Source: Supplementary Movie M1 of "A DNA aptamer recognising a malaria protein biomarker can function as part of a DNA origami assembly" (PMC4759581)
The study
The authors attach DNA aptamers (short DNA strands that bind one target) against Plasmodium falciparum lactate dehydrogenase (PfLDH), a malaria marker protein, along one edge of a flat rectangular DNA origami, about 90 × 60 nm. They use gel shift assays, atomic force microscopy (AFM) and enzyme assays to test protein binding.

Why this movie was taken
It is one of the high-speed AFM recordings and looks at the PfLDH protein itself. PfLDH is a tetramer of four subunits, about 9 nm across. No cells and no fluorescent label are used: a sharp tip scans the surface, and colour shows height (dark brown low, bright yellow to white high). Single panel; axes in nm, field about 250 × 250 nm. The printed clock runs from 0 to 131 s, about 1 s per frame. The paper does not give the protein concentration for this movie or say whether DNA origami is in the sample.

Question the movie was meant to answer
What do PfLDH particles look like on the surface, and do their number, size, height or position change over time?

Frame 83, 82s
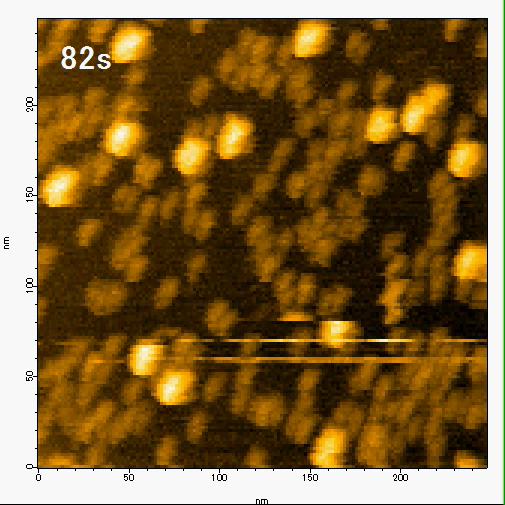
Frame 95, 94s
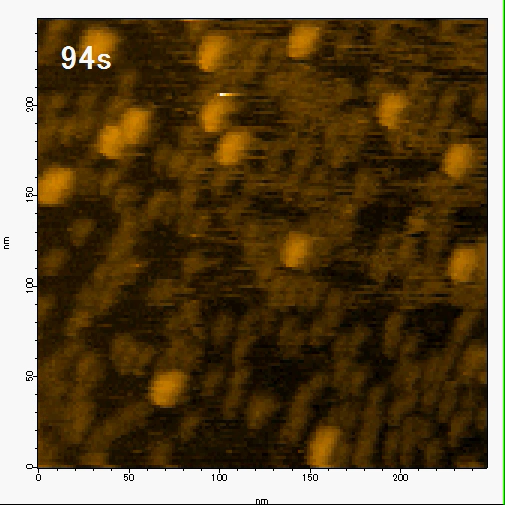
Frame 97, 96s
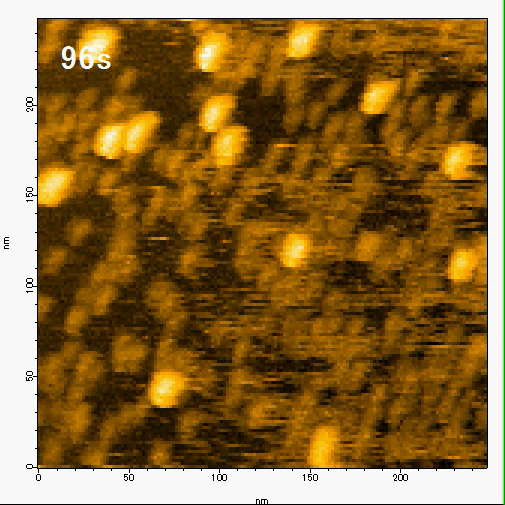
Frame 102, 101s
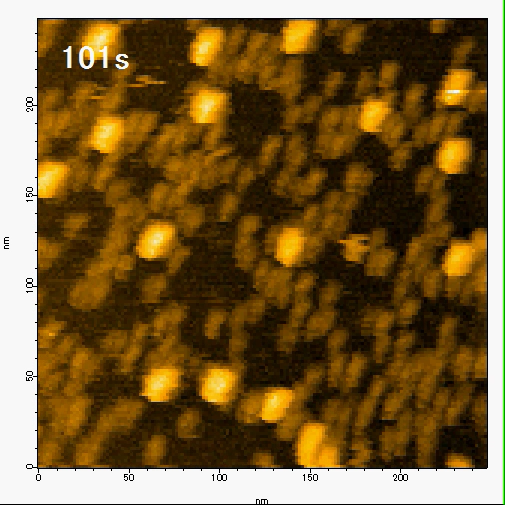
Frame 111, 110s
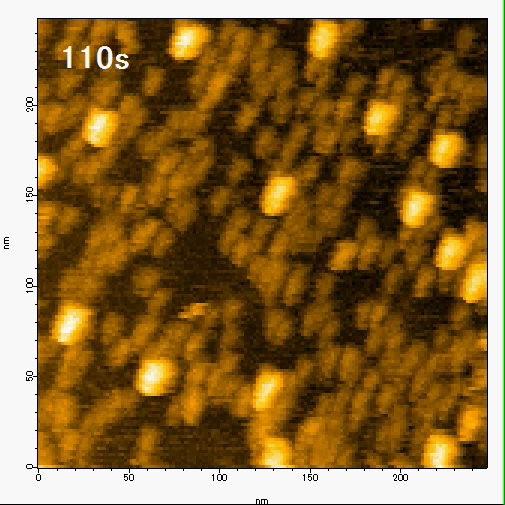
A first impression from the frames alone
Tall PfLDH particles drop to low protein through an intermediate height lasting about 1-3 scans. Seen: some tall particles do not switch directly to low lobes. They hold a reduced height at nearly the same site for one or more scans and then become low, while neighbours keep their height. In the upper-left case the first drop falls within a single scan (98 s). Known: lactate dehydrogenase tetramers are dimers of dimers. Inference: the intermediate may be a partly dissociated tetramer, which would give a single-molecule view of stepwise disassembly. Tip damage or reorientation on the surface could look the same.

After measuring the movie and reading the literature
Some tall PfLDH particles shrink before collapsing
In one height movie of a malaria enzyme, 8 of 30 tall particles that collapsed first showed a lower form, about four fifths of full height, for one to three scans; whether this is loss of subunits, turning over or an effect of the scanning tip was not tested.

What cannot be decided comes first. The movie has no calibrated heights, volumes, force series or crosslinked enzyme, so the number of subunits and the cause of the drop are untested.

PfLDH is a four-subunit enzyme. In Movie M1 tall particles land on mica and later become low lobes. I converted colour to relative height and set the tall particles of each frame to 1. Of 30 hand-picked descents, 8 show an intermediate at 0.77-0.89; 3 hold it for two or three scans (frames 104-105, 105-107, 118-119). The other 22 go directly, are cut within one scan, or pass near 0.6-0.7. In the named upper-left case the height goes 1.00, 0.98, 0.82, 0.65, 0.50, a stepwise fall rather than a held plateau. The reader's centre case is a scan-line cut; the right-hand case passes about 0.69 for one scan. The observation therefore holds for some particles in this movie only.

In four isolated traces the footprint shrinks by 30-40%. Tall neighbours in the same scans stay at 0.96 or higher, though some have footprints as small as 63 px. All 15 narrow intermediate blobs, from about 11 particles, later became low, but the area limit was chosen after seeing the data. One wider particle (frames 123-132) sits at 0.85-0.90, rises to 0.96 and falls again without collapsing. A similar height can therefore be reversible, as expected for an intact particle turning over.

A partly dissociated tetramer is my best reading, at about 50%. The reader's dimer-of-dimers version gains no support: a flat dimer should be low, and calling the remnant a trimer or upright dimer is conjecture. Reorientation (25%) and tip or scan effects (20%) remain open. By eye, 7 clear and 1 streaky descent are cut with the bottom still tall and the top reduced, and one shows the opposite. If contact time were random, 7-8 of 30 has p between 0.002 and 0.05, depending on the assumptions. That suggests, without showing, that the tip triggers some drops.

In Movie M5, 0 of 2 measured descents show the 0.83 level. One steps through about 0.6 and one falls directly. The other four movies were not testable.

The source already calls M1 tetramers dissociating into monomers, and I found no intermediate in the passages and the two figures read. Human LDH-A in bulk follows a tetramer-dimer-monomer model. What is left as new is small: a brief lower form in 8 of 30 descents, of unknown composition.

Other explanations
1. Reorientation or flattening of an intact tetramer, about 25%. For: one particle at frames 123-132 goes 1.08, 0.89, 0.86, 0.85, 0.88, 0.96, 0.90, 0.89, 0.85, 0.90 with mostly wide footprint (74-104 px), checks. Against: the terminal remnants are mostly narrower (35-69 px) and none recovered.
2. Change during one scan, or tip deformation or sweeping, about 20%. For: frames 26, 27, 49, 51, 99, 107 are cut; frame 104 has a streak at the first drop of the best three-scan case. Against: 3 of 30 hold whole-particle intermediates for 2-3 scans, and median roughness is like that of tall particles (0.066 versus 0.067), although the upper tail of that group is rougher (90th percentile 0.20 versus 0.085).
3. Display scaling or a global tip change, under 5%: tall neighbours in the same scan stay at 0.96 or more.
4. A second particle lying on low lobes, under 5%: position is continuous.

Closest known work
Nearest opened: the source, PMC4759581 (keyword passages): same movie, same tall-to-low event, called tetramer to monomers; left as new is only the short intermediate height in 8 of 30 descents.
PMC8799922 (opened by keyword): human LDH-A dissociation fitted as tetramer-dimer-monomer from activity and light scattering. Same family and stepwise model; differs in being bulk, human enzyme, no AFM.
Not opened, abstract openings only: PMC5684232 (two-step proteasome alpha7 disassembly by HS-AFM), PMC10823521 (multistep nucleosome disassembly by HS-AFM), PMC7496922 (HS-AFM imaging can disrupt streptavidin-biotin binding).

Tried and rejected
My first count of about 10 of 30 was too high: on the curated list it is 8, and 3 hold for 2 or more scans. 'About eight last steps' under the tip is corrected to 7 clear and 1 streaky, and in frame 99 it is the first drop, not the last. Display scaling rejected. No repeated frames (minimum difference 7.5; duplicate frames in other movies not checked). Automatic end-tracing was contaminated by touching neighbours and replaced by eye on normalised sheets. The 0.56-0.72 group was not called a second intermediate: it can last about 15 scans (frames 46-60) and may be stacked lobes. Footprint of the upper-left case not used because of its touching neighbour.

